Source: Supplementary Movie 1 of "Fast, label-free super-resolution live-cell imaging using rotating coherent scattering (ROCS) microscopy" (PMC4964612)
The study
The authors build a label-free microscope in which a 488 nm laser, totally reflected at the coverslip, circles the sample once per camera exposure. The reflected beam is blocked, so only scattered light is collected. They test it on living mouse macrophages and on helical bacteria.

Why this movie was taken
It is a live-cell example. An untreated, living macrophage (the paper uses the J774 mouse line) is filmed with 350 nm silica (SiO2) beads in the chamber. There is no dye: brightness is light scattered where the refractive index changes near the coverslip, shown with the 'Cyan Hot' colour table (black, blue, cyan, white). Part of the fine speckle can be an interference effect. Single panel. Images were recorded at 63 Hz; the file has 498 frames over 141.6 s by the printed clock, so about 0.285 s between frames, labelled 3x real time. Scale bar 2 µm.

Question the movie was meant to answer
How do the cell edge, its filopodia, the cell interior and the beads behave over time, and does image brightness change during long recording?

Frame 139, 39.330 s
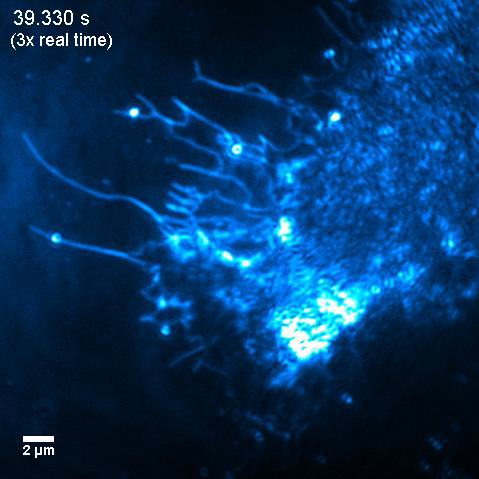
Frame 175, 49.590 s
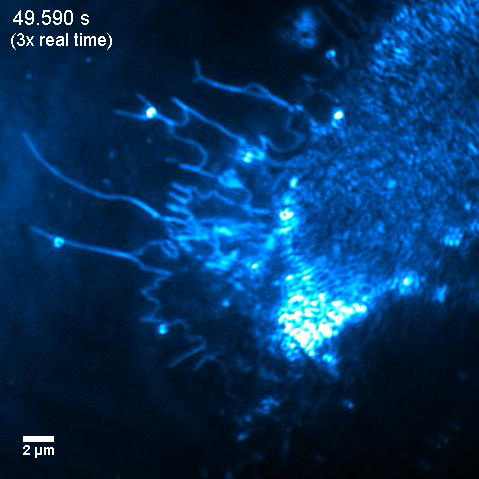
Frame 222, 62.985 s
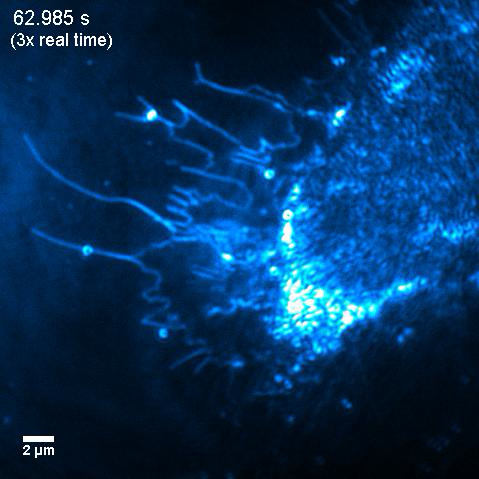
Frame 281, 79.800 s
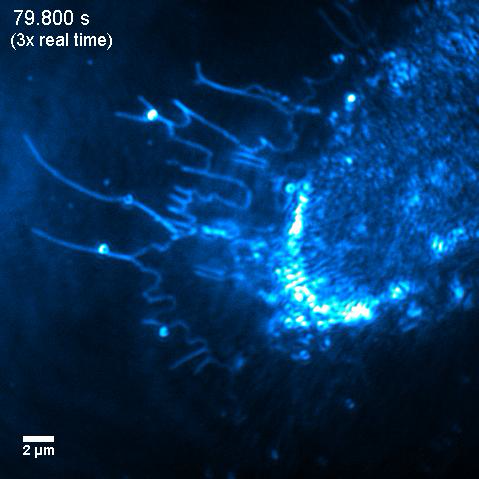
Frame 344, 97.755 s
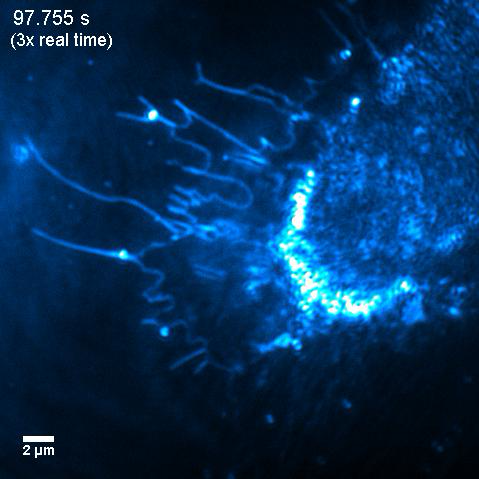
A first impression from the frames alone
Meandering threads follow the former veil border and stay slack instead of running radially as taut fibres. Seen: by about 43-50 s the broad veil and star of processes are replaced by one continuous thread with repeated bends, by eye about 1 µm apart. It lies roughly where the veil's outer border was at 24-34 s. It then keeps nearly the same bends for about 90 s while the contact zone withdraws. Neighbouring fringe filopodia also become linked by hairpins and a U-shaped loop. Established: classic retraction fibres run back toward the withdrawing edge and are often straight under tension. Inference: the thread may be a collapsed membrane rim pinned at many glass contacts, or a buckled tube with excess membrane. The earlier retraction-fibre reading does not explain the course along the old border or the persistent slack.

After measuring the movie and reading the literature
Retreating macrophage leaves a wavy pinned thread
In one macrophage, a thin sheet at the cell edge collapsed into a single zigzag thread that kept most of its shape for about 90 seconds; its two outward bends sit near the tips of earlier filopodia and one loop sprang back and was drawn out again, so it looks more like a stretchy tube held at several points than a slack thread.

Some tests are missing: there is no membrane, actin or adhesion label, no pulling test, and this is one event in one cell. What the thread is made of and what holds it are therefore inferred.

What is seen. A thin sheet pushes out between the lower filopodia at about 15-30 s and then breaks up. Bright clumps form at 32-39 s and clear by 41-42 s, leaving one unbroken wavy thread running sideways from the fork of the lower filopodium, past the stuck bead, to the lowest rods. It is about 10-13 µm long over a 7 µm chord, and most of it stays within 0.2 µm for the rest of the movie. The first reader saw this correctly.

The claim that it follows the veil's outer border fails: it lies 0.9-1.7 µm inside the 20-34 s border and shifted copies fit as well. Overlap beats chance only from about 32 s, during the collapse. Its two outward bends lie 0.2-0.4 µm from ridge ends, the tips of filopodia, already there at 1-8 s (2 of 2; p 0.024-0.036, uncorrected). Inward bends do not, and only 1 of 5 limbs overlies an early ridge better than chance. So old tips seem to mark the bends, but most of the path is new. One lower rod loses its cell-side part at frames 136-144 and afterwards ends at the thread.

Waviness is weak evidence of slack. The middle lobe is drawn towards the cell at 52-57 s, springs back 1.1 µm in 2-3 s, is drawn out again and then stays. Its length changes about twofold while neighbouring bends hardly move. Against firm pinning everywhere, the thread jitters by 13-74 nm, more than a stuck rod (8-22 nm), and slack in the later lobe is not excluded.

Best reading, about 65%: a retraction-fibre-type membrane tube, made when a receding edge caught at a few contacts and collapsed between them. No other opened movie shows this forming (0 of 5, all too short); a fixed cell shows a static look-alike.

The paper pictures the thread in Figure S5d,f,g without discussing it; Figures 3 and 4 show no such thread. Fibres anchored at discrete points are established, and synthetic bilayers show pinned receding edges becoming tubes that link the pinning points. What is left as new is one apparent live-cell case. Labels, an adhesion marker and pulling the lobe with a trapped bead would test it.

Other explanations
1) Buckled tube or filament with excess length, about 15%. For: persistent bends; jitter above the stuck rod; a later, longer lobe that stays put, so some slack then is not excluded. Against: recoil and changing lobe length, unless length was fed from unresolved neighbouring parts.
2) Outer rim left exactly where it lay, about 5%. For: ridge match from 32 s. Against: 0.9-1.7 µm inside the 20-34 s border, no closer than shifted copies. A rim that fell back and then pinned belongs to the best explanation.
3) Separate filopodia overlapping in projection, about 5%. For: the uppermost limb overlies an older filopodium. Against: 4 of 5 limbs do not; rounded U-turns; the lobe moves as one loop.
4) Actin-driven growth shapes the lobe, about 8%. For: two extensions; the cause of the second is unseen. Against: a blurred blob lay on its cell side during the first (frame 192), suggesting a pull.
5) Imaging artefact, about 2%. Against: stable position for 90 s; visible in the paper's Figure S5.

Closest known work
Nearest: PMC13217610 (passages read): synthetic bilayer patches on glass, where receding edges catch at pinning points, become jagged and end as tubes linking those points. Same: edge-to-tube route and bent path. Differs: lipid only, cooling-driven. Left as new: the same sequence apparently happening in a living macrophage, with bends near old filopodium tips and a recoiling lobe (1 event).
PMC11900186 (passages read): retraction fibres are branched membrane tubes about 100 nm thick, anchored at tips and discrete places, shaped by tension. Differs: no sideways zigzag from a collapsing sheet in the passages read.
PMC7617726 (passages read): review; branched tubes anchored to the substrate.
PMC6750930 (passages read): macrophages leave about 30 nm membrane particles where filopodia and lamellipodia retract; particles, not a thread.
PMC8975811 (passages read): later ROCS work on J774 filopodia; no such thread in the passages read.
PMC4167701 (passages read): filopodium shaft adhesions and lamellipodial cycles; a possible source of pinning.

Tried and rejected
Veil-border overlap against shifted copies: not better than chance. Limb-by-limb overlap with early filopodia: 1 of 5 only; my first by-eye claim that several limbs overlie old shafts is withdrawn. Whole-thread overlap with early frames: p 0.05-0.13. First jitter estimate used a trace that cut a corner and the bead centroid included background; replaced by the frame-360 trace with a stuck rod as control. Automatic lobe tracing after 70 s jumps to a shortcut; an intensity-based extent was used, which itself dips at times (e.g. 163 px at 71 s, 165 at 105 s). Template drift was unreliable in some crops; drift was set by hand from the stable landmarks. Thread brightness is roughly stable, 131 to 113 above background. Ten searches (titles and abstracts only) found no zigzag sideways retraction fibre in macrophages.

